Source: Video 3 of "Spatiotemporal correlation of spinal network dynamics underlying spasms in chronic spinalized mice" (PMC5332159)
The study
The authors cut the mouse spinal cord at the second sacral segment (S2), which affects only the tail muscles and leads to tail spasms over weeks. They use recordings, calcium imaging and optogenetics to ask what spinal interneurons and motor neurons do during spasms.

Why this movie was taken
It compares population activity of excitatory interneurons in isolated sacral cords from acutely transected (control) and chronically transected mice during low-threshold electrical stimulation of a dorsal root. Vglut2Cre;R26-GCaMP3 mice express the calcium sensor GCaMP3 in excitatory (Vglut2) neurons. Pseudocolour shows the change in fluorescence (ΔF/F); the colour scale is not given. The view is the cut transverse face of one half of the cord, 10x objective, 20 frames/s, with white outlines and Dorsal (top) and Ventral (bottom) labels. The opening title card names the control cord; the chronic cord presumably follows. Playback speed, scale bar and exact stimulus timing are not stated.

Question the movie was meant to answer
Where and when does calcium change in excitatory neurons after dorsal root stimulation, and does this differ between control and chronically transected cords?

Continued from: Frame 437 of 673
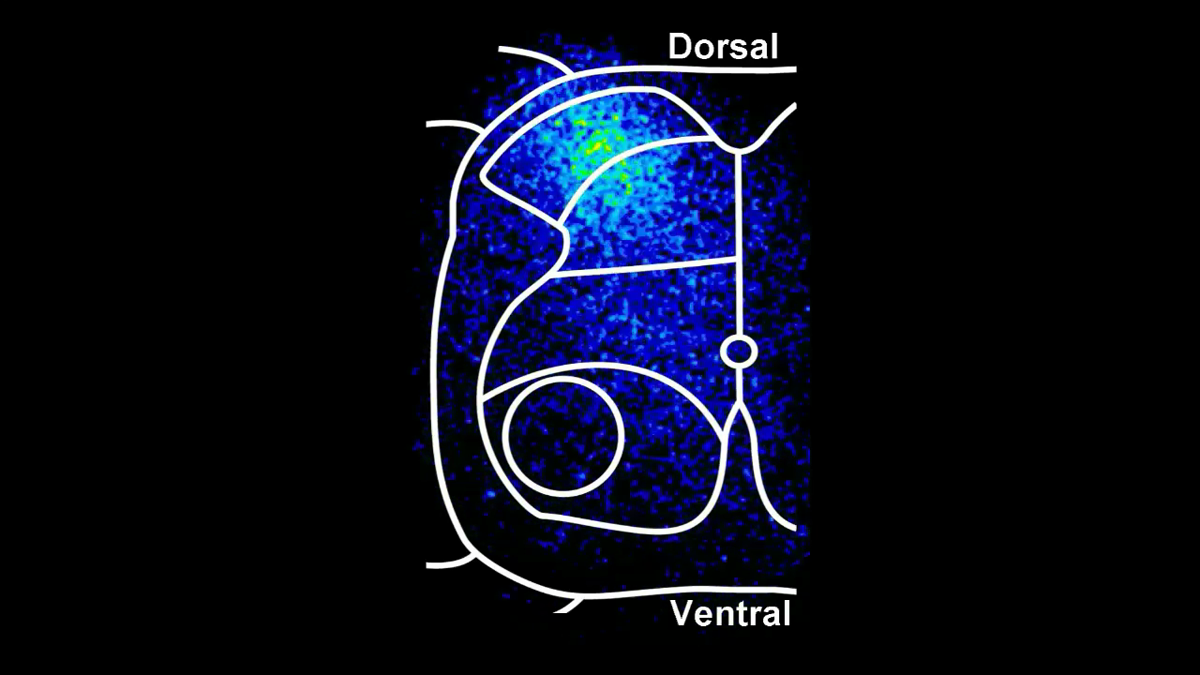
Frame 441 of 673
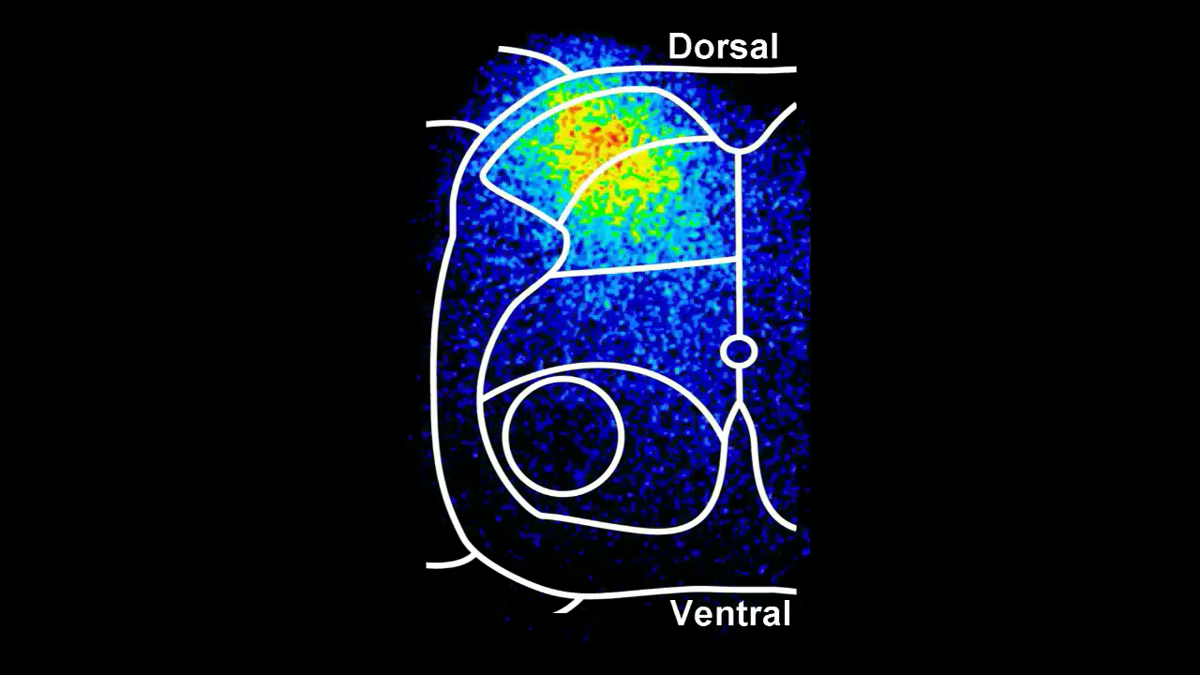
The lesioned cord's dorsal excitatory network is still building its response, recruiting more Vglut2 neurons or driving the same ones harder. ΔF/F more than doubles again across the superficial-deep border between frames 437 and 441 and spreads medially through the deep dorsal horn. Successive movie frames carry unequal numbers of recorded images, so the apparent jumps in this rise should not be read as separate volleys.

Continued firing through mutual excitation could drive this growth, but GCaMP3 may also still be reporting calcium from one brief volley, because it brightens over many tens of milliseconds. The focus stays in place as it grows, so neurons there are probably driven together rather than by a travelling wave. Signal at the root entry also rises, from afferents, movement or scattered light.

The intermediate zone brightens modestly, perhaps through relay from dorsal neurons, though scatter could contribute. The probable motor nucleus remains quiet, so strong dorsal excitation has not visibly reached Vglut2 neurons there.

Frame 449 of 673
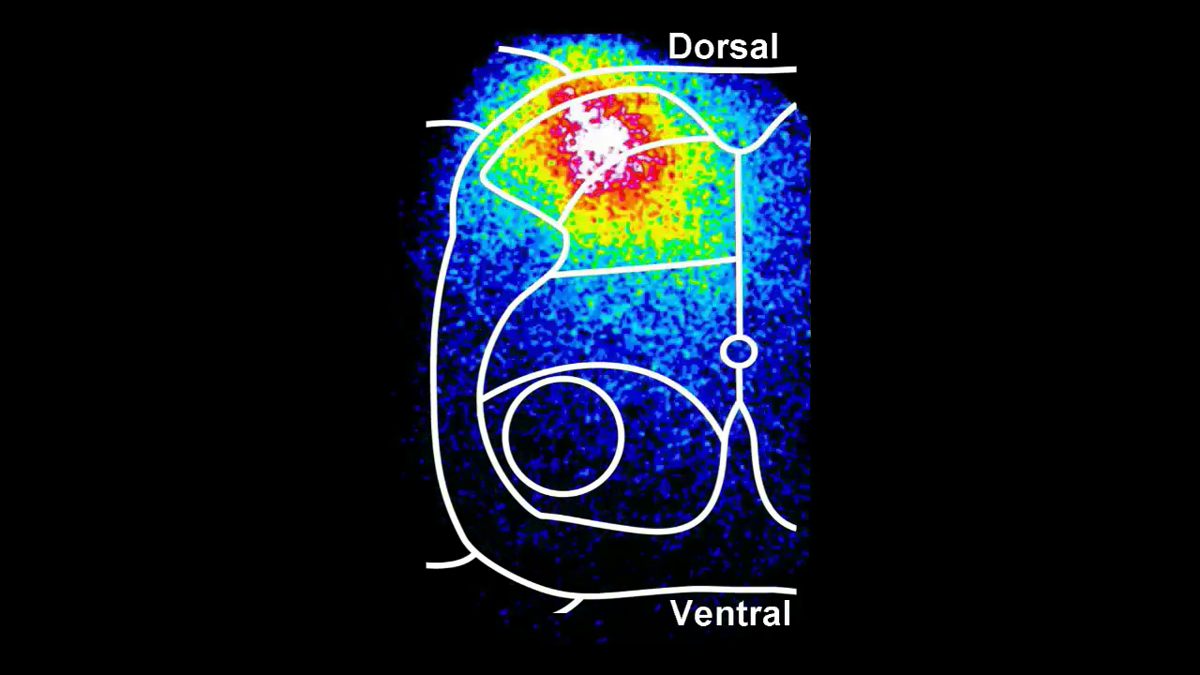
The lesioned cord's dorsal Vglut2 neurons keep accumulating calcium well after the marker went off. ΔF/F climbs until a core across the superficial-deep border reaches the top of the colour scale, and that core then enlarges without moving. Any further rise inside it is hidden.

Such prolonged growth favours continued firing over GCaMP3 lag from one brief volley, because in heart cells this sensor rises within about 60 ms (PMC4630588), though the unknown playback speed leaves this open. Recurrent excitation, slow NMDA receptor currents or persistent inward currents, with weakened inhibition, could sustain it. In rat motor neurons a single sacral dorsal root pulse evokes an NMDA-dependent depolarisation of about 1 s after both acute and chronic injury (PMC4026713); the movie cannot separate these causes.

The deep dorsal horn is now strongly active to near its ventral border, and the intermediate zone brightens in a smooth gradient. Relay could contribute, but signal also spreads into the dorsal white matter, across the midline and beyond the cord, so scattered light is substantial. The probable motor nucleus gains only faint speckle, too little to show ventral recruitment.

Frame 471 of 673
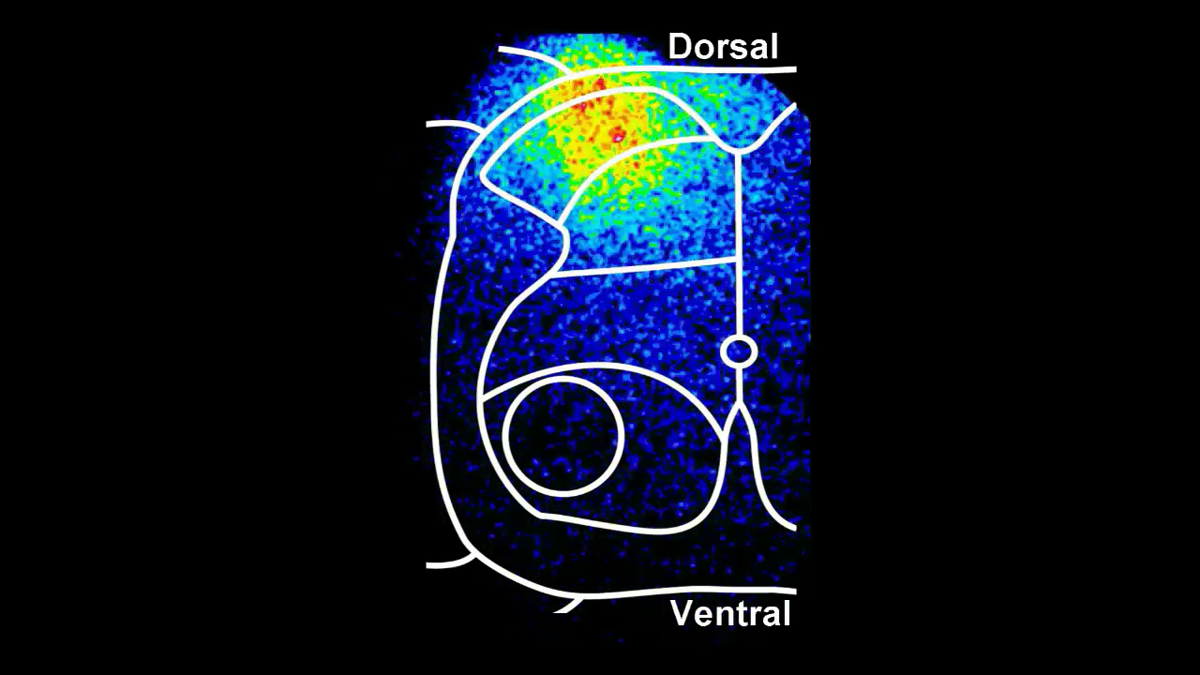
The lesioned cord's dorsal Vglut2 neurons pass their peak at about frame 453, and their calcium then falls. The core at the superficial-deep border briefly enlarges, then shrinks, with almost none of it still at the top of the colour scale by frame 471. Firing has probably dropped enough for pumps and exchangers to clear calcium faster than it enters. GCaMP3 releases calcium slowly, so some of this tail could outlast the spikes.

The decline is uneven: the deep dorsal horn dims most, while the superficial horn and the tissue just dorsal to it, near the root entry, hold on longer. Superficial neurons may fire longer or clear calcium more slowly, and labelled afferents could contribute.

Intermediate ΔF/F fades alongside the dorsal signal, as expected of scattered light or relay that depends on dorsal drive; it gives no sign of a separate, self-sustaining burst there. The probable motor nucleus stays quiet throughout, so even the peak brought no visible ventral recruitment.

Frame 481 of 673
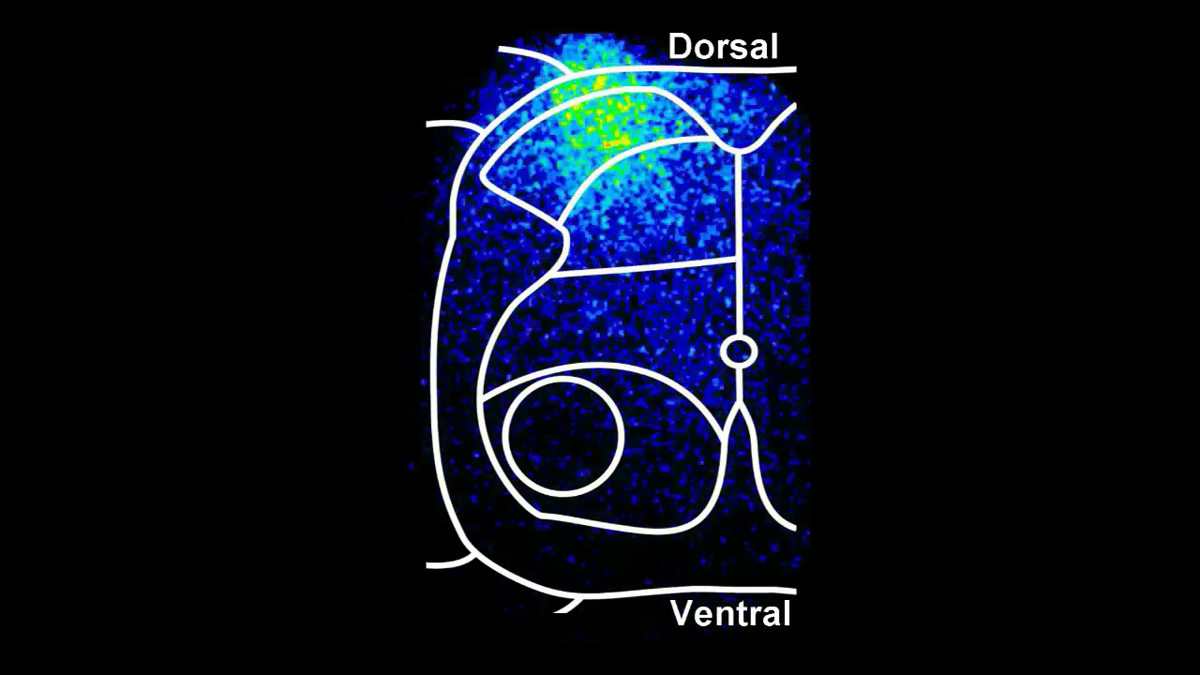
The lesioned cord's dorsal Vglut2 neurons continue to recover, with no second burst. ΔF/F falls steadily to little more than half across the dorsal horn by frame 481, leaving a moderate focus whose brightest point now lies in the outer superficial horn, toward the root entry. Calcium is probably being cleared faster than any remaining firing admits it, so this tail may be mostly extrusion and slow GCaMP3 unbinding; weak asynchronous firing could prolong it.

The superficial horn, deep horn and tissue just dorsal to the horn now fade in nearly the same proportion. The faster deep dimming seen by frame 471 has therefore ended, leaving the focus more dorsal than the superficial-deep border where the burst was centred. The ventral part of the deep horn falls to sparse speckle.

The intermediate zone retains only weak speckle, and the probable motor nucleus stays quiet, so no delayed ventral wave appears. Even so, this dorsal calcium response outlasts its stimulus marker far longer than the control's did, though that does not prove equally prolonged firing.

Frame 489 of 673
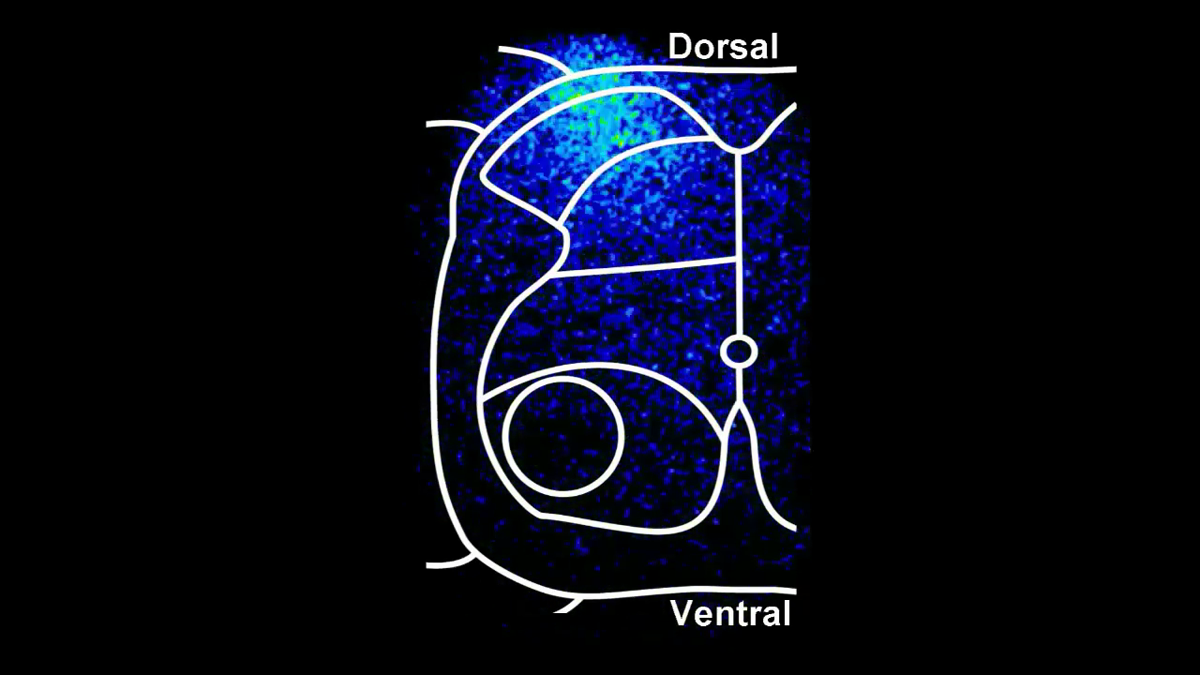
The lesioned cord's dorsal Vglut2 neurons keep returning toward rest, and no renewed burst interrupts the recovery. ΔF/F falls by about another third in both the superficial and deep dorsal horn, keeping a nearly constant proportional rate in which the signal halves about every 13 frames. That is what calcium extrusion and GCaMP3 unbinding would produce once most firing has stopped, although weak residual firing could stretch the tail and the colour scale may not be linear.

What remains is a modest focus in the outer superficial horn, with weaker signal at the superficial-deep border and in the tissue just dorsal to the horn near the root entry. Labelled afferent fibres may contribute there, but scattered light is an equally simple explanation for the part outside the grey matter.

The deep dorsal horn is now mostly sparse speckle ventrally, and the intermediate zone thins by about the same fraction. The probable motor nucleus stays quiet, so Vglut2 activity there still shows no delayed recruitment.

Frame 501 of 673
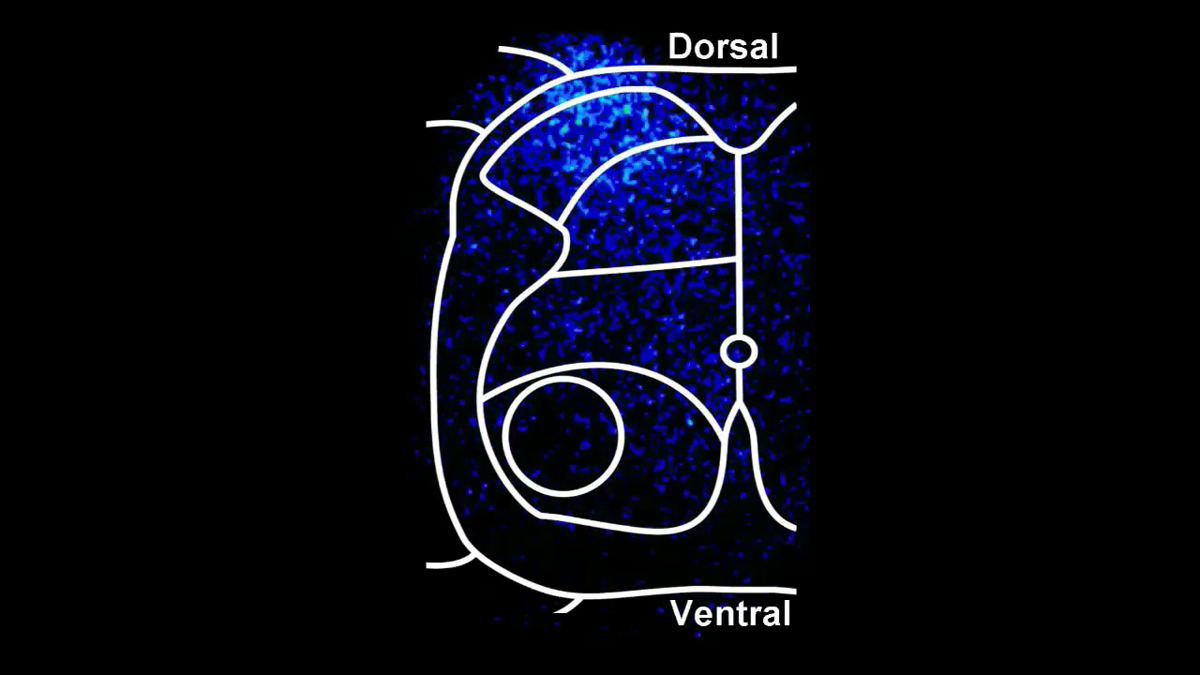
The lesioned cord's dorsal Vglut2 neurons approach rest, their calcium still falling without a second burst. ΔF/F falls steadily through frame 501 to about half its frame 489 level, leaving a weak patch over the superficial horn, its border with the deep horn and the root entry. The patch fades in place and at an unchanged proportional rate, as expected if calcium extrusion and GCaMP3 unbinding now dominate in the same neurons that were driven. Sparse residual firing could still slow the tail.

The deep dorsal horn drops to speckle about twice as strong as that of the intermediate zone. The intermediate zone also loses about a third, and the lateral white matter and the tissue across the midline fall by about half. Part of the intermediate signal therefore follows the dorsal decline, as scattered light, relayed excitation or a shared baseline would, and the rest is probably noise or background activity. The probable motor nucleus stays quiet, with no late ventral recruitment.

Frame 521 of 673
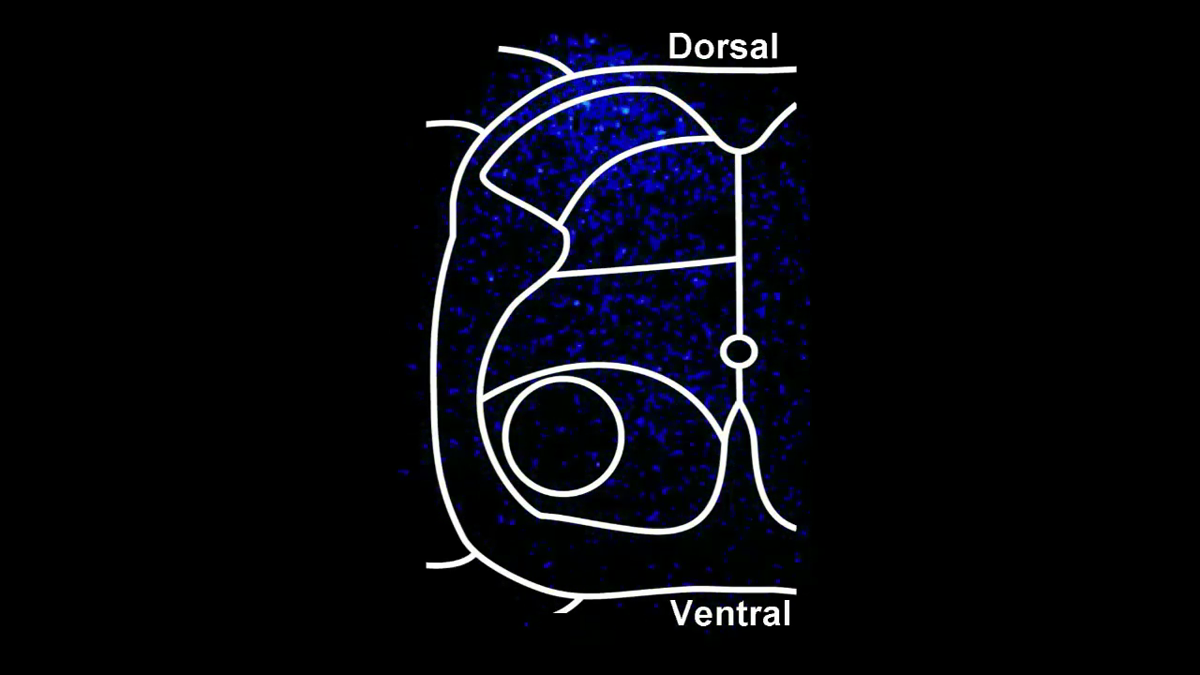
The lesioned cord's dorsal Vglut2 neurons are almost back at rest. ΔF/F continues its smooth decline and falls to well under half across the superficial horn, the deep horn and the tissue just dorsal to them, leaving only faint signal, brightest in the outer superficial horn. Calcium extrusion and GCaMP3 unbinding probably account for most of it, since the proportional rate stays the same as before and no pause or new rise interrupts it.

The signal just outside the grey matter remains weaker than that inside and fades at least as fast. The tail therefore does not retreat toward the root entry, and nothing here calls for afferents that recover more slowly than the neurons; scattered light from the horn is enough.

Intermediate speckle also thins, partly with the dorsal signal and partly as a shared background decline that includes the tissue across the midline. The probable motor nucleus stays quiet.

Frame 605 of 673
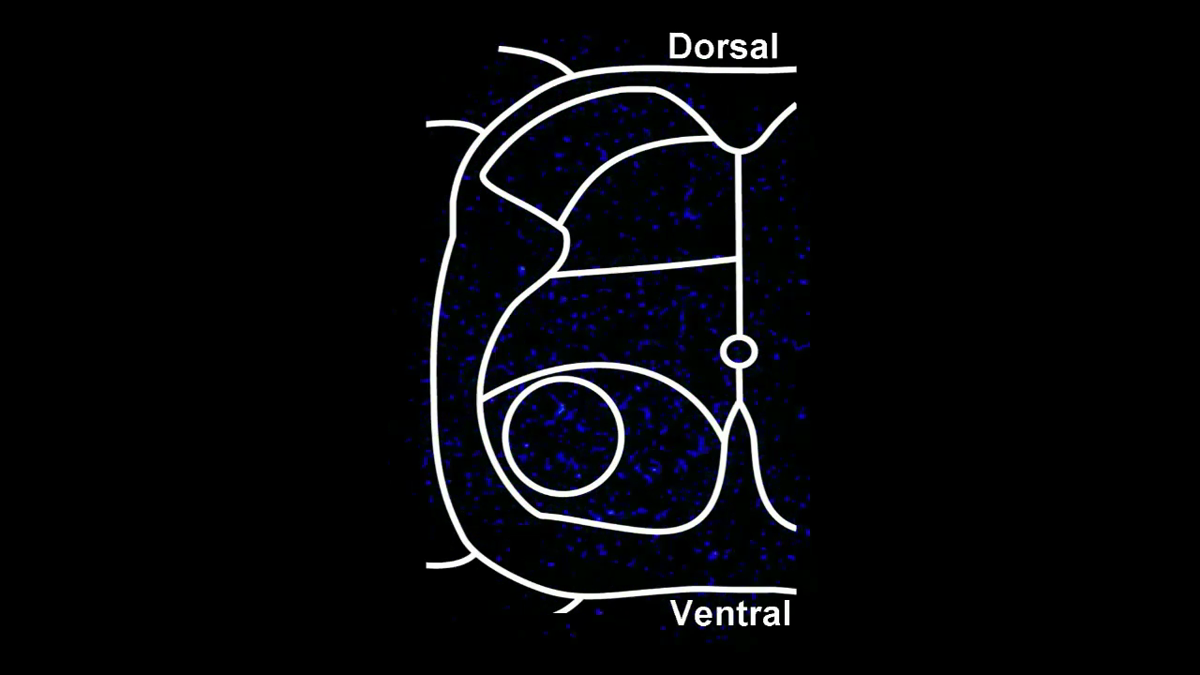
The lesioned cord's ventral excitatory network now produces a brief, delayed burst after the dorsal Vglut2 neurons have returned to rest. Dorsal ΔF/F sinks to background by about frame 549, and the ventral horn is still quiet at frame 565. By frame 567 ΔF/F has risen abruptly in the ventrolateral part of the probable motor nucleus and the tissue just beside and beneath it. It peaks at frames 569-571 while the medial ventral horn rises more weakly, roughly halves by frames 577-579, and is mostly gone by frame 591, with sparse residue at frame 605.

Its confinement to the ventral horn argues against scattered dorsal light or a global baseline shift. Ventral interneurons and their terminals around motor neurons probably carry the signal; mouse motor neurons generally lack VGLUT2 (PMC3856137), though some labelled ones could contribute. Long-latency polysynaptic drive, favoured by weakened inhibition, could trigger it, but the gap and only slight intermediate brightening equally allow a spontaneous burst. It comes about 154 frames after marker onset, later than the whole poststimulus stretch shown for the control cord, so the control cannot exclude an equally late event. Such activity could excite motor neurons during spasms, but the movie records no motor output.

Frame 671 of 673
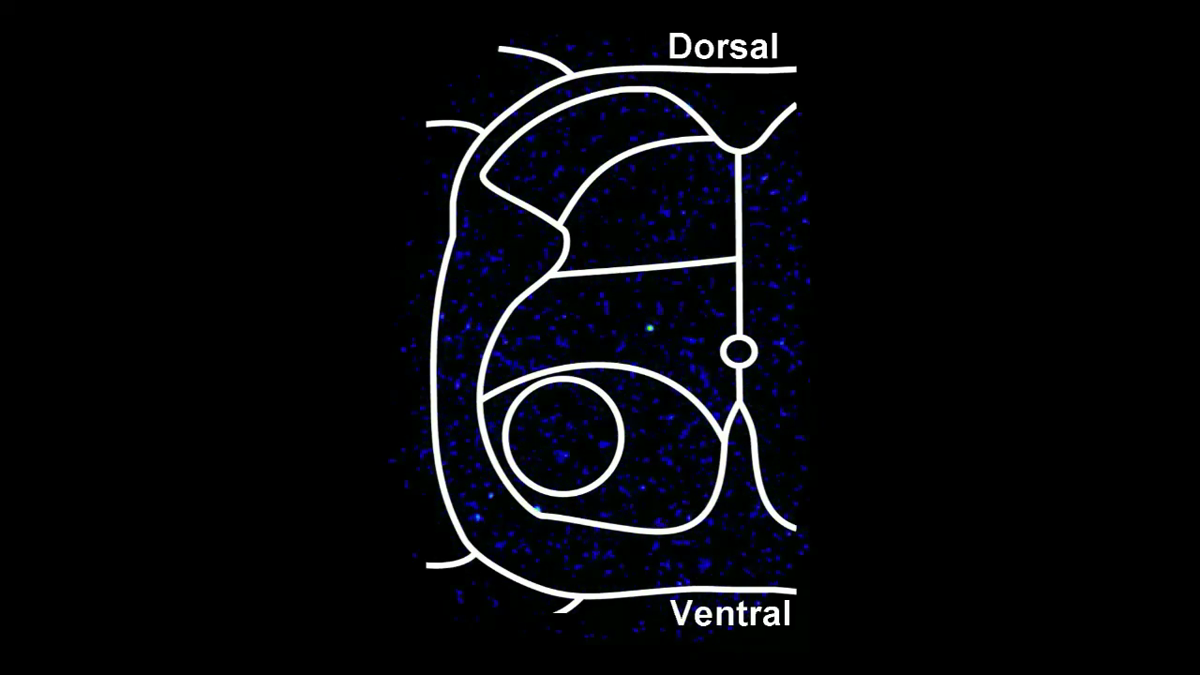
The lesioned cord's excitatory network settles after its ventral burst, and no second population wave follows. The slight excess of ΔF/F left in the probable motor nucleus and medial ventral horn lingers at frame 616 and merges into background by about frame 638, consistent with calcium clearance and GCaMP3 unbinding. The dorsal horn stays at rest.

One cell-sized focus in the intermediate grey matter, lateral to the central canal, appears faintly by frame 649 and brightens in place through frame 671. It could be a single Vglut2 neuron firing spontaneously, but its neighbours do not join it. A damaged cell slowly loading calcium, or drifting debris, is equally possible, especially as small spots also strengthen in the ventrolateral white matter.

Overall, the lesioned cord gave a larger, longer dorsal response than the control, plus a late ventral burst at a delay the shorter control recording did not cover. The dorsal difference fits greater excitability or weaker inhibition after injury, but one sweep per cord cannot establish the cause or tie that ventral burst to the stimulus.

